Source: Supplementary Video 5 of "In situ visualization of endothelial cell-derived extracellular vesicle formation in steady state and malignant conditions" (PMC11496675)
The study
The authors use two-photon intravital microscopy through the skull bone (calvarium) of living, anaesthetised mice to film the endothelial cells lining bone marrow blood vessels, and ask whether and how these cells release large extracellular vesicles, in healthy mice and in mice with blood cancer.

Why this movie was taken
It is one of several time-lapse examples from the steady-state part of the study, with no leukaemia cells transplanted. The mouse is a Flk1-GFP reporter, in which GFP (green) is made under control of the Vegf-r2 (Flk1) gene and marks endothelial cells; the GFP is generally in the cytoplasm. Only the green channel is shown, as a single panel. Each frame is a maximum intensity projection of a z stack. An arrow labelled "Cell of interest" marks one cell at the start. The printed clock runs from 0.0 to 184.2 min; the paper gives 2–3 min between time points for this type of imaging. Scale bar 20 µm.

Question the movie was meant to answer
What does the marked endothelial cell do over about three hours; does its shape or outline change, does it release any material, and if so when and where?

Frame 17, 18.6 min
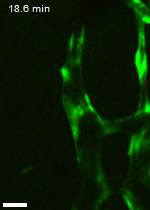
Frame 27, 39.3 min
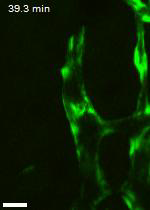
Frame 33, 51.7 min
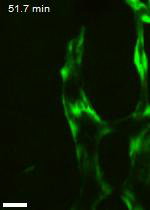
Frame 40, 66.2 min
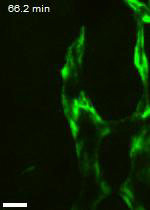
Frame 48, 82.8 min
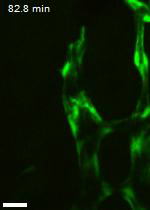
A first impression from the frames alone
An endothelial bridge across the vessel resembles an intraluminal pillar or septum. Seen: a lobe that ended short of the far wall at 0.0 min becomes a transverse mass by 39.3 min. From about 50 to 99 min it is a continuous arch to the far-wall band, with GFP-poor space on both sides. Known: in other vascular beds, endothelium from opposite walls can meet to form pillars during intussusceptive remodelling, often near branches. Inference: this could be a pillar that forms, fails and sheds debris, linking vesicle release to vessel remodelling. A cell simply wrapping the near or far surface of the tube would project the same way.

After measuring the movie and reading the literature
Endothelial arch across marrow vessel, pillar not shown
In one movie, one bone marrow vessel-lining cell brightens and reshapes until the flattened image shows it spanning the vessel, but whether it crosses the blood space could not be tested with the full stack, and the few single slices in the paper do not show a pillar.

The decisive test, whether this arch crosses the blood space, could not be run: the stack is not supplied and no lumen dye was used here. What follows concerns one cell in one movie.

The marked endothelial cell does come to form an arch in projection. Between the cell and the opposite wall band, the weakest point of the connecting path rises from 75-82 grey levels in the first minutes to 148 at 50 min and 205 at 66 min, fluctuates, is high again at 99-108 min, and drops to about 70 by 161 min. Paths across the vessel just below and above stay near 15-30 until 99 min, so the arch is not noise. Drift is below one pixel, and the cell region brightens while the rest of the field dims.

The start is less dramatic than reported. A thin, dim strand already linked lobe and far band at 0-4 min. The movie shows thickening and reshaping of an existing contact or overlap, not two walls first meeting.

The paper supplies a partial test. Supplementary Fig. 4f matches this cell in shape and timing, in one 5 um slice. In one of three slices, at 97 min, the two side-wall pieces are bright while the arch's left limb looks dim and smeared; the projection then shows it much brighter. I infer that much of that limb lay above or below the side-wall plane, as a cell wrapped over the tube would. In the other two, at 109 and 114 min, the right half is sharp and continuous with the wall band. That counts against a wholly wall-hugging cell: this part may bulge into the lumen, and the authors label it a bleb. No slice shows a complete septum.

A round vesicle lies free at 110-114 min while the arch is still connected, and breakup follows by 161 min, so release did not wait for the arch to fail. Two of five other movies have similar-looking projected strands or loops: Video 6, called apoptotic-like by the authors, and Video 2. None shows a demonstrable pillar. Whether this cell was dying is untested; Annexin V-negative vesicle formation is described for other cells.

The source paper displays this structure as blebbing and, in what I read, does not discuss a bridge. Pillars, some transient, have been filmed in zebrafish with fine z sampling; those authors require 3D time-lapse evidence. Best judgement: a mostly wall-hugging endothelial cell seen in projection (about 60%), perhaps with a partial luminal bulge (about 25%). A pillar is possible but unlikely (about 5%). Cross-sections of the original stack or lumen dye would decide it.

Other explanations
1) One-sided bleb or fold bulging into the lumen from the far-wall side without spanning it, about 25%. For: in-plane right half in 2 of 3 slices, labelled Bleb by the authors. Against: does not explain the left limb, which looks dim and diffuse at 97:08. It could coexist with the best explanation. 2) True transluminal pillar or septum that forms and fails, about 6%. For: projected connection up to 0.87-0.92 of the dimmer end, near a branch, dark on both sides, later breakup, and 2 of 3 slices partly in plane. Against: a link pre-existed; the 97:08 slice; no evidence on divided flow or a tissue core (not testable here); the vesicle is already free at 110-114 min while the arch bottleneck is still 138-224, so release did not require the arch to fail first. 3) Pre-existing vessel geometry (carina or end cap of a branch diving in z) revealed by GFP or focus change, about 9%. For: branch-point position, 5 um steps, z position not checkable. Against: shape changes markedly while in-plane drift stays below 1 px. Bleaching, splicing or noise as the whole cause: rejected.

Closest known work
Nearest opened besides the source: PMC10706262 (opened, passages): 3D time-lapse of zebrafish transluminal pillars arising from intraluminal folds, sprouts and lumen expansion, about one third disappearing between 28 and 48 hpf. Same: transient lumen-crossing endothelium is a known kind of event. Differs: embryonic fish plexus, z steps 0.5-0.75 um, many hours; the authors ask for 3D time-lapse evidence and say mammalian beds remain to be studied. PMC11496675 (source; opened): same cell shown as blebbing and EV formation, no pillar claim. PMC8175082 (abstract only): pillars that fail to fuse in ccm2-mosaic zebrafish. PMC6026200 (abstract only): zebrafish pillars. PMC5735140 (abstract opening only): plasticity of femoral marrow vasculature; bridges not checked. Left as new: nothing established; only the untested idea that a mammalian marrow pillar might fail and release vesicles.

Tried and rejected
Drift, repeated frames and bleaching as the cause: rejected. Lumen-crossing controls above and below the arch: low to 99 min; the upper control later rises to 28-58, so it is a weaker control after the window. Values in frames 1, 58 and 96 are affected by printed annotation and were not relied on (frame 1's link is confirmed by unannotated frame 10, 75). Same field in 3D: Videos 3 and 4 show other vessels. Video 9 too coarse. Two searches for marrow intussusception and one for lumen-spanning endothelial bridges found no direct match. Figure pixels could not be measured by script, so slice brightness is by eye. Lumen dye, stack sections and flow: not testable.

